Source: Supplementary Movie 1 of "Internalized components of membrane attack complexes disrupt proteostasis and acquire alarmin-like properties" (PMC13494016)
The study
The authors treat cultured human umbilical vein endothelial cells (HUVECs) with PRA, sera from allo-sensitised transplant candidates that contain donor-reactive antibodies and are supplemented with human complement. They ask what happens to C9, a component of the membrane attack complex, after it is deposited on these cells.

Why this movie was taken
To follow added C9 in live cells relative to early endosomes. HUVECs stably express Rab5-GFP (green, early endosomes) and receive PRA spiked with C9 labelled with pHrodo, an acid-sensitive dye (presumably the red channel). Four panels, left to right: green, red, merge, and a panel that appears to show only the overlapping signal (yellow); the panels are not labelled. The printed clock runs from 0 to 165 sec over 12 frames, about 15 s apart; how long after PRA addition it starts is not stated. No scale bar. The file order and caption point to this movie, but a similar one with ZFYVE21-GFP and AF647-labelled C9 cannot be fully excluded.

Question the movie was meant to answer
Does the C9 signal coincide with Rab5-marked endosomes, and does this change over time?

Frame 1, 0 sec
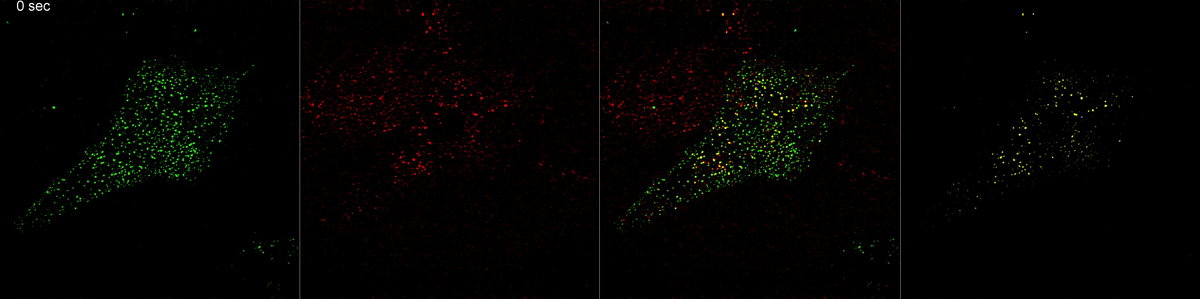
The cell in view is a human endothelial cell under antibody and complement attack. Donor-reactive antibodies in PRA bind its surface and activate complement, and C5b-8 then recruits C9, which polymerises into membrane attack complexes. Nucleated cells commonly survive by shedding or internalising these pores. In endothelial cells, other work shows clathrin-dependent uptake into Rab5 endosomes, which become signalling platforms within about 30 min (PMC6529429). Rab5-GFP marks these endosomes. C9-pHrodo brightens as its compartment acidifies, so it favours internalised C9 over C9 still at the surface.

C9 uptake is already under way at clock zero. The spread, tapering cell holds hundreds of separate Rab5 endosomes, and a subset carries C9, most clearly around a rounded C9-poor area in the cell body and at the base of the long extension beside it. Only about a quarter to a third of detectable Rab5 endosomes coincide with C9, whereas about four fifths of the C9 puncta lie at a Rab5 endosome; the rest may be later endosomes or C9 outside the Rab5 pathway. C9 puncta also fill the area beside this cell, probably a neighbour expressing little or no Rab5-GFP. Endosomes are so dense that displacing one label by a few endosome widths would still match half or more of the C9 puncta, so C9 and Rab5 keeping company over the coming frames would be stronger evidence of shared endosomes.

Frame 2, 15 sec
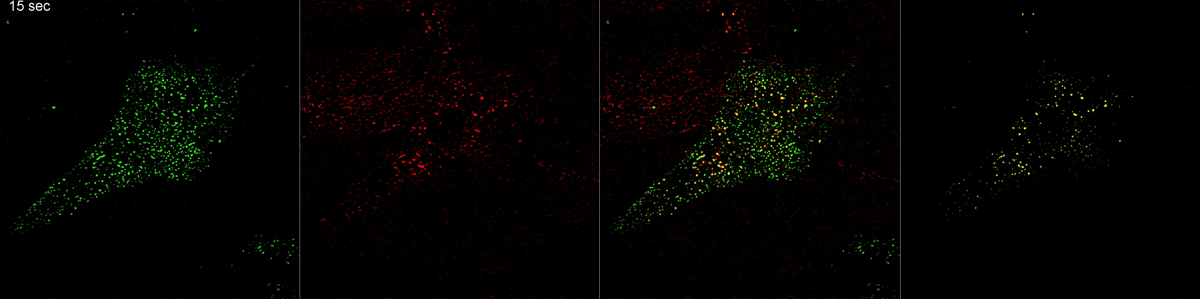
Over these 15 seconds the larger C9-carrying endosomes mostly stay put and keep both labels. Several bright double-positive endosomes in the cell body, and others toward the extension, hold nearly the same positions. That persistence supports C9 residing in or on Rab5 endosomes better than the first snapshot did, although nearly stationary neighbours too close to resolve could also stay overlapped.

The endosomes at the base of the extension are more dynamic. Separate puncta there give way to a short, curved chain carrying Rab5 and some C9, while a nearby group draws closer together and its C9 signal strengthens. Rab5 is known to promote endosome tethering and fusion, so these compartments may be docking or merging; a tubule, or an endosome moving during acquisition, could look the same. Brighter C9-pHrodo could reflect acidification or pooled cargo, but Rab5-GFP also brightens along the extension and about doubles in the other Rab5-GFP cell, so a focus shift probably contributes much of it. Most Rab5 endosomes still lack obvious C9, so no cell-wide increase in overlap is evident.

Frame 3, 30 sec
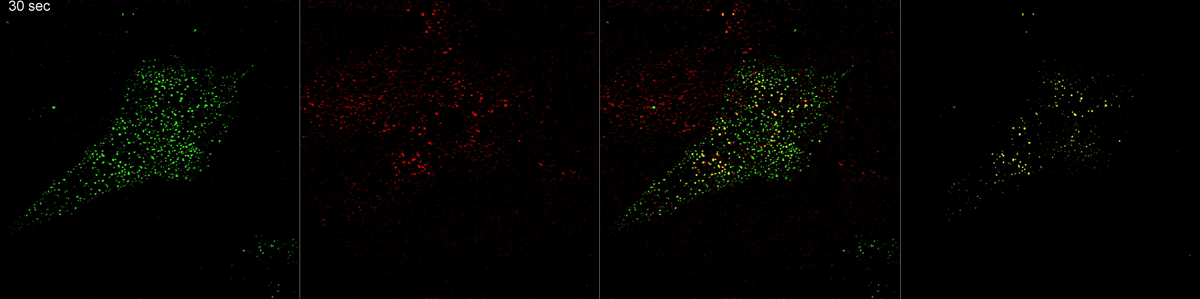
The larger C9-carrying endosomes persist through a third time point. Several in the cell body keep both labels with little displacement, which makes chance crossings a poor explanation for those structures, though tightly apposed, unresolved compartments remain possible. Such limited movement would fit endosomes that are tethered or crowded rather than on long microtubule runs.

The base of the extension is still the most dynamic region. The short curved Rab5 chain has gone, and a compact endosome carrying Rab5 and C9 sits near one end of its former position. A tubule that retracted, puncta that merged, or a moving endosome caught during acquisition could each explain this; 15-second sampling cannot tell them apart.

The nearby C9-rich group has partly separated into distinct puncta, and its C9 signal no longer looks stronger. The earlier drawing together therefore looks more like transient contact or a focus change than lasting fusion or progressive acidification. Most Rab5 endosomes still lack obvious C9, with no clear cell-wide gain in overlap.

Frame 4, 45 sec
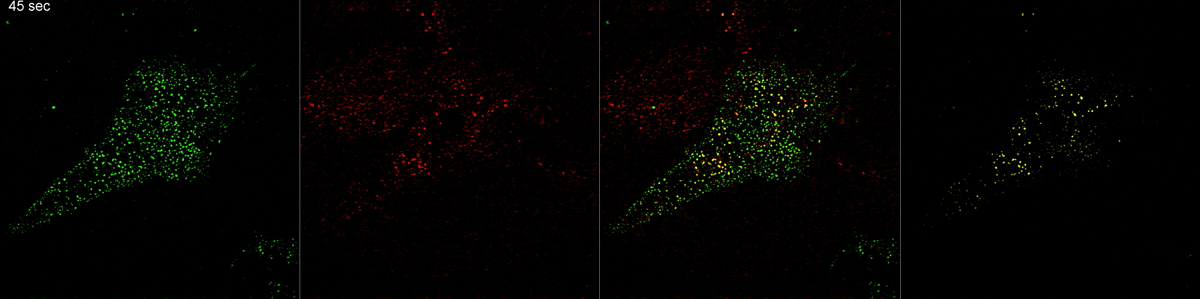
The larger C9-carrying endosomes remain in place and double-labelled for a fourth time point, including those along the edge of the cell body, while dimmer Rab5 endosomes around them are harder to match. Bright Rab5 endosomes without detectable C9 hold their positions just as well, so carrying C9 does not by itself appear to immobilise an endosome; crowding or tethering could hold both kinds, and dim endosomes may simply drop below detection.

At the base of the extension, the C9-rich cluster keeps its overall layout, but some members shift relative to one another. Two neighbouring double-positive endosomes now nearly touch and form an elongated structure. Docking, early fusion or a brief encounter could each explain this, and the previous contact in this region did not last.

In the neighbouring area with little Rab5-GFP, a few C9 puncta form short lines that persist. These could follow membrane folds or cytoskeletal tracks, and may include C9 still at the surface. Total C9 signal there is unchanged. Overlap is more visible in the extension, but both labels brighten there together, so this does not show net delivery of C9.

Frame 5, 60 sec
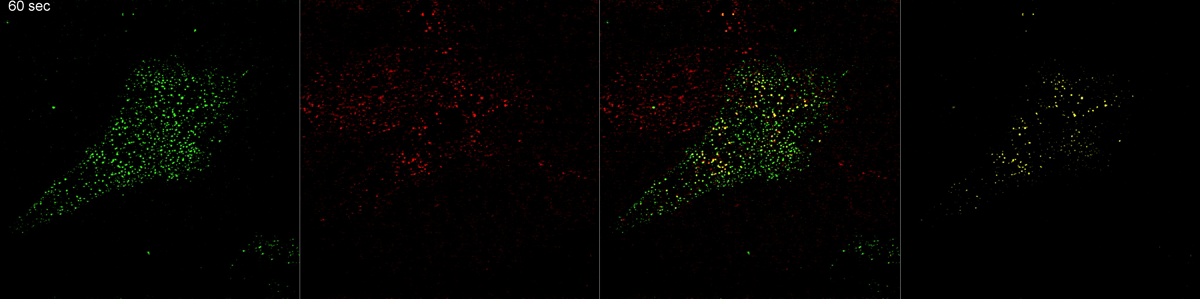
The C9-rich endosomes at the base of the extension hold their arrangement almost unchanged for these 15 seconds. Closely apposed members stay together, so this looks more like docking or crowding than a passing encounter, with fusion unresolved. C9 dims in about half of these compartments and brightens in almost none, including one elongated group at the edge that breaks into fainter puncta, while Rab5 there barely changes. Ongoing acidification would do the opposite.

Large C9 endosomes in the cell body also stay in place around the rounded C9-poor area. Rab5 endosomes lie across that area about as densely as around it, yet almost none carries C9. If it is the nucleus, those Rab5 endosomes probably lie above or below it, while the C9-bearing ones gather beside it.

Further along the extension, fewer C9 puncta remain visible and overlap with Rab5 drops, so the slight gain noted at 45 seconds was not sustained. Rab5-GFP also dims near the tip, so a focus shift there is likelier than selective loss of C9 from endosomes. In the neighbouring area, a short C9 line persists, consistent with C9 held along a stable structure. Cell-wide, overlap is stable rather than rising.

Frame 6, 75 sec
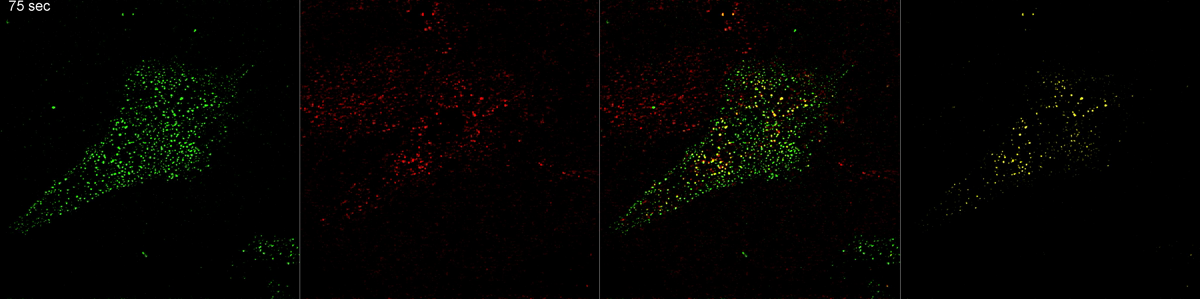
The C9-carrying endosomes in the extension were not lost. C9 puncta reappear along it together with a brighter Rab5 signal near the tip, and double-positive endosomes are visible there again. Recovery of both labels within 15 seconds supports the focus explanation for the dip at 60 seconds and argues against rapid unloading and reloading of C9.

At the base of the extension, the C9-rich endosomes keep their layout, most of them brighten in C9, and additional C9 puncta become visible around them. Those newly visible endosomes could have acidified or moved in, but the simultaneous change along the extension makes a shared focus shift more likely. The C9-poor rounded area in the cell body persists, still consistent with the nucleus.

In the neighbouring area, C9 dims on the side next to this cell and strengthens on the far side. Opposite changes within one cell fit a tilt of the focal plane better than C9 loss. Its puncta remain scattered, with only a few in short lines. Net C9 delivery to Rab5 endosomes is still not evident.

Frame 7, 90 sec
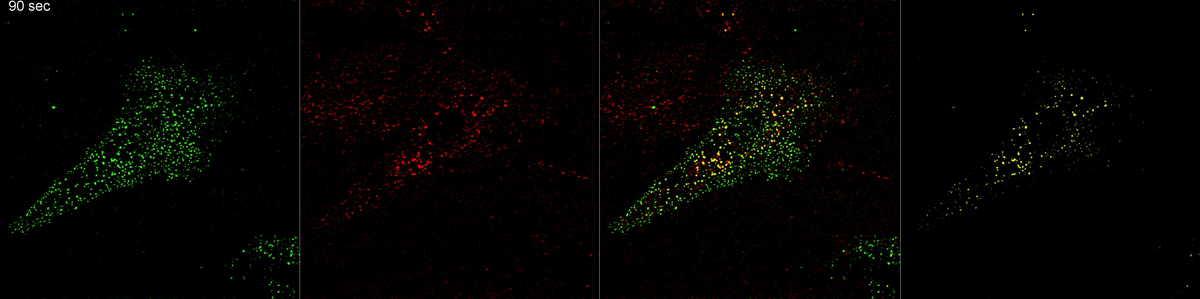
C9-carrying endosomes become more visible along the whole extension and at its base over these 15 seconds. Rab5 and overlap about double near the tip, and C9 rises there with Rab5 in nearly unchanged proportion. At the base, closely spaced members join into short, curved chains without leaving their positions, and more than half of the C9 compartments brighten while Rab5 rises less. These compartments could be docking or fusing, and acidification could add to the C9 signal at the base.

A focus change is a strong alternative, and the better explanation for the extension. Rab5 and C9 also about double in the other Rab5-GFP cell, while Rab5 fades over the C9-poor area, at the broad end and at the opposite, thin edge of the main cell. C9 in the neighbour with little Rab5-GFP also dims, most where it borders this cell.

Large double-positive endosomes in the cell body hold position around the C9-poor area. The gain in overlap is thus mainly local, in the region that comes into focus, and earlier gains did not last.

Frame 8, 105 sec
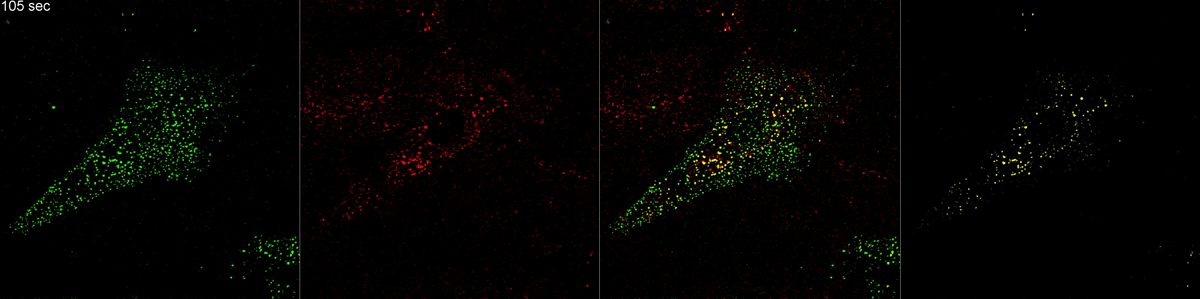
The C9-rich endosomes at the base of the extension stay clustered, and the gain in double labelling seen at 90 seconds is held there and along the extension, without growing further. One short chain carrying both labels keeps its position and becomes straighter. This contact has outlasted a single sampling interval, so stable docking or early fusion is more plausible here than a passing encounter, though neither is resolved. Beside it, one compartment shifts toward C9 with relatively less Rab5, while another nearby double-positive structure loses much of its C9. Rab5 loss during endosome maturation could explain the first change, but one 15-second step cannot separate that from small movements or focus.

Many of the larger double-positive endosomes around the C9-poor area barely move, extending the evidence that C9 and Rab5 share these compartments. C9 in the neighbour with little Rab5-GFP dims further, and Rab5 fades further at the broad end and over the C9-poor area, while the other Rab5-GFP cell brightens again. The shift of focus that began at 90 seconds therefore probably continues. Many Rab5 endosomes still lack obvious C9, and overlap falls at the broad end as it holds in the extension, so there is no uniform rise across the cell.

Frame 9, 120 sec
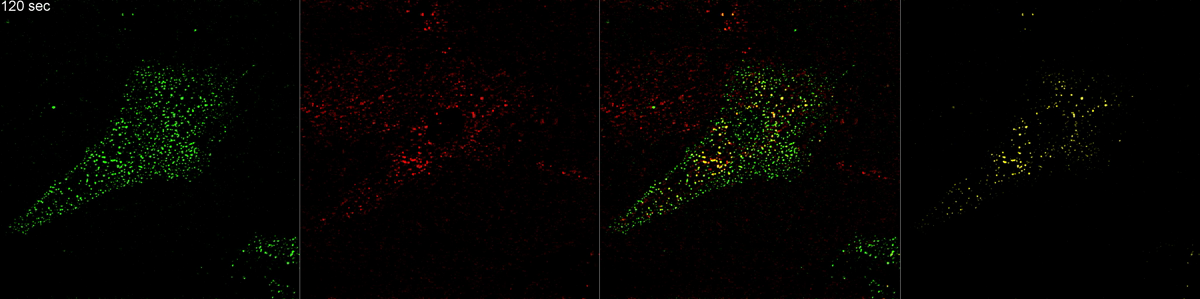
The short chain at the base of the extension keeps C9 and Rab5 together through another 15 seconds, with nearly the same position and shape. This favours stably docked or partly fused endosomes over a passing contact, although a tubular endosome could look similar.

Beside it, the compartment that had shifted toward C9 at 105 seconds again shows strong Rab5. That reversal weakens the suggestion of Rab5 loss during maturation, which usually proceeds one way; a small displacement between neighbouring endosomes or a focus change is likelier. Some nearby C9-rich puncta with little Rab5 dim, so acidification is not driving a uniform rise in signal.

Most of the large double-positive endosomes around the C9-poor area stay in place. Toward the cell's broad end, overlap becomes more widespread because Rab5 brightens there while C9 does not, and Rab5 also returns over the C9-poor area. Along the extension, and in the other Rab5-GFP cell, both labels weaken together. This is the reverse of the change at 90 seconds and fits focus swinging partly back, so net C9 delivery to Rab5 endosomes remains unproven.

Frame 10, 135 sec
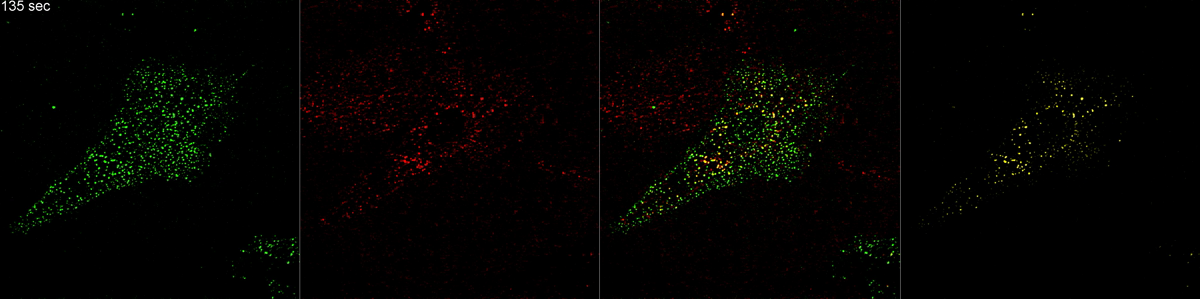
The C9-rich endosomes at the base of the extension keep their layout while most hold or lose C9 signal over these 15 seconds. The short chain dims in both labels without moving. One adjoining member strengthens in C9 as its Rab5 falls slightly, so the group still looks like an irregular line but does not pack more tightly overall. Fusion that pools C9, acidification, or partial loss of Rab5 could explain that one member, but earlier C9 shifts here reversed, and its neighbours do not follow.

In the extension, C9 and Rab5 both fade further, and overlap with them. A C9 punctum near the tip persists in place, while fainter ones around it become hard to match. The other Rab5-GFP cell dims at the same time, and Rab5 recovers a little at the main cell's opposite, thin edge. The swing of focus seen at 120 seconds therefore appears to continue, which explains the fading better than C9 leaving its endosomes.

Many double-positive endosomes around the C9-poor area remain in place. C9 and Rab5 thus still share a stable subset of endosomes, without a cell-wide gain in overlap over this interval.

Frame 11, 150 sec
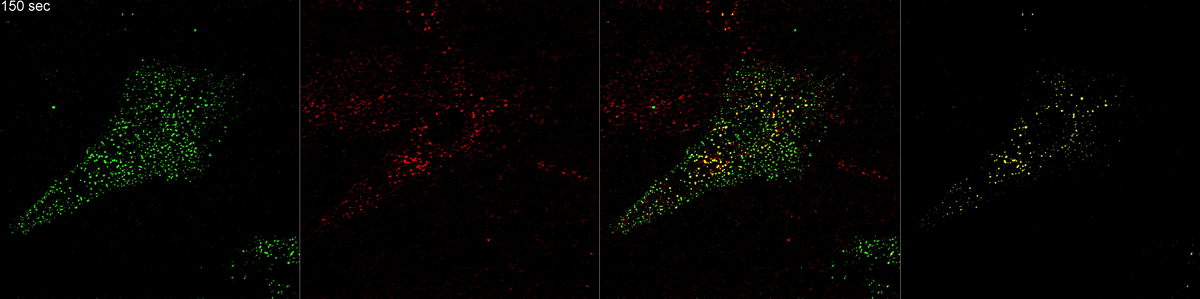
C9-carrying endosomes in the extension stay where they were while more of them show both labels. The C9 punctum near the tip, a short bent structure farther back and a close pair beside it can be matched in place across these 15 seconds. These compartments are probably tethered or confined in the narrow process, rather than running along tracks.

The gain in double labelling there is probably not new C9 delivery. C9 and Rab5 brighten together along the extension, and Rab5 rises by about half in the other Rab5-GFP cell, while Rab5 fades over the C9-poor area and at the main cell's opposite thin edge. In the low-Rab5 neighbour, bright C9 puncta become fewer although total C9 is unchanged. The same pattern appeared at 90 seconds and had only partly receded by 135 seconds, which points to repeated focal tilt or drift.

The cluster at the extension's base brightens in C9 more than in Rab5 but shows separate puncta in places, so full fusion is not supported. Acidification could add to C9 there, though the focus change makes it hard to isolate. Many double-positive endosomes around the C9-poor area persist.

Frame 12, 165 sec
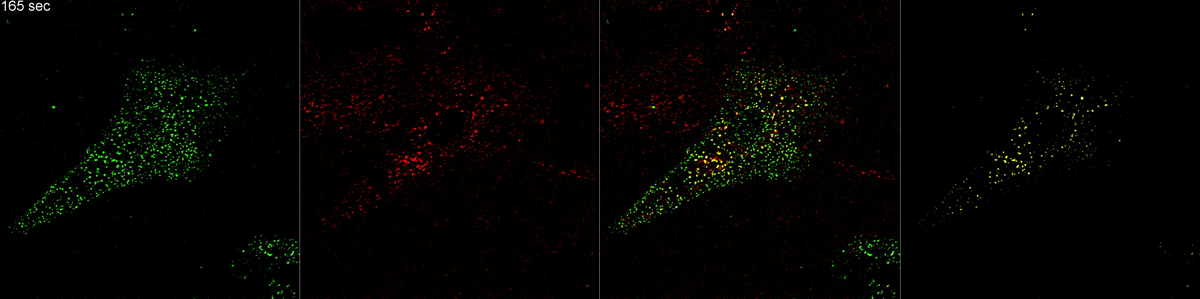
C9 remains in a stable subset of Rab5 endosomes to the end of the movie. Double labelling fades a little toward the extension's tip but holds along the rest of the extension. C9 in the low-Rab5 neighbour is unchanged overall.

At the base of the extension, the chain stays in place with both labels, and C9 strengthens in many compartments while Rab5 barely changes, so C9 with little Rab5 is more apparent between and beside the chain's members. These could be later compartments that have shed Rab5, endosomes that have acidified, or endosomes slightly out of register; similar shifts reversed before. A short group along the nearby edge also gains C9.

Of the brightest double-positive endosomes at 0 sec, about 70% of positions are double-labelled now and nearly half have been in every frame, making shared residence the best reading, although tight apposition is not excluded. Over 165 seconds the overlap signal in the cell rises by about a third, mostly in the extension and its base and beside the C9-poor area, and falls at the thin edge. In the extension C9 and Rab5 rise together in constant proportion, and across the cell the two labels correlate no better than at the start, so improved focus there explains most of it. At the base, C9 has gained about 75% and Rab5 about 30%, which leaves room for local acidification or C9 accumulation. Otherwise, most C9 loading probably preceded the recording or is too slow to detect here.

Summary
Donor-reactive antibodies in PRA activate complement on endothelial cells, and C9 completes the membrane attack complexes. Cells can survive by internalising these pores, which Rab5 endosomes can then sort or use for signalling (PMC6529429). Here C9 already lies in or against a subset of Rab5 endosomes at 0 sec, so uptake probably began earlier. Of 57 bright double-positive endosomes at 0 sec, 25 positions stay double-labelled in every frame and 41 are so at 165 sec. They gather around a C9-poor area, perhaps the nucleus, and at the base of the extension beside it. At that base, C9-rich endosomes draw together at 15 sec and separate by 30 sec; one pair comes close at 45 sec and becomes a short chain that persists to the end, consistent with docking or a tubular endosome; fusion is unresolved. Overlap in the extension steps up at 75–90 sec, recedes partly by 135 sec and recovers at 150 sec. Both labels change together there and in another cell, while Rab5 changes oppositely at the broad end and thin edge, so focal tilt probably explains most of it.

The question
The movie answers partly. C9 coincides with Rab5 endosomes in every frame: about four fifths of C9 puncta lie at a Rab5 endosome, against half to two thirds when one label is displaced, while most Rab5 endosomes lack detectable C9. Lasting pairs make chance crossing unlikely, but tight apposition below the resolution remains possible. Over time the overlap signal in the cell rises by about a third and stays up after 90 sec. In the extension C9 and Rab5 rise in constant proportion, and across the cell their correlation stays near 0.53, so this is not evidence of progressive C9 delivery. At the base of the extension C9 gains about 75% and Rab5 about 30%, a possible local acidification or accumulation that focus changes prevent confirming. One cell, one focal plane and no scale bar also limit the answer.

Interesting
First, C9-bearing endosomes are perinuclear if the C9-poor area is the nucleus. Rab5 endosomes lie over that area as densely as around it, but C9 is about ten times sparser there, peaks just outside it and falls toward the periphery. Endosomes may collect C9 as they move inward, or only deeper compartments may be acidic enough to light pHrodo. I am confident of the pattern in this cell, not its cause; marking nucleus and centrosome, with and without nocodazole, would test transport.

Second, carrying C9 does not make an endosome less mobile. Among Rab5 endosomes of equal brightness, those with C9 stay in place from frame to frame no more often than those without. Apparent restlessness of small endosomes largely follows dimness. Confidence is moderate at 15-second sampling; faster volumetric tracking would test it.

Third, C9 outpaces Rab5 at the base of the extension. This could be acidification, with low confidence because focus shifts at the same times. Pairing pH-insensitive and pHrodo labels on C9, in image stacks, would separate acidification from added cargo and from focus.

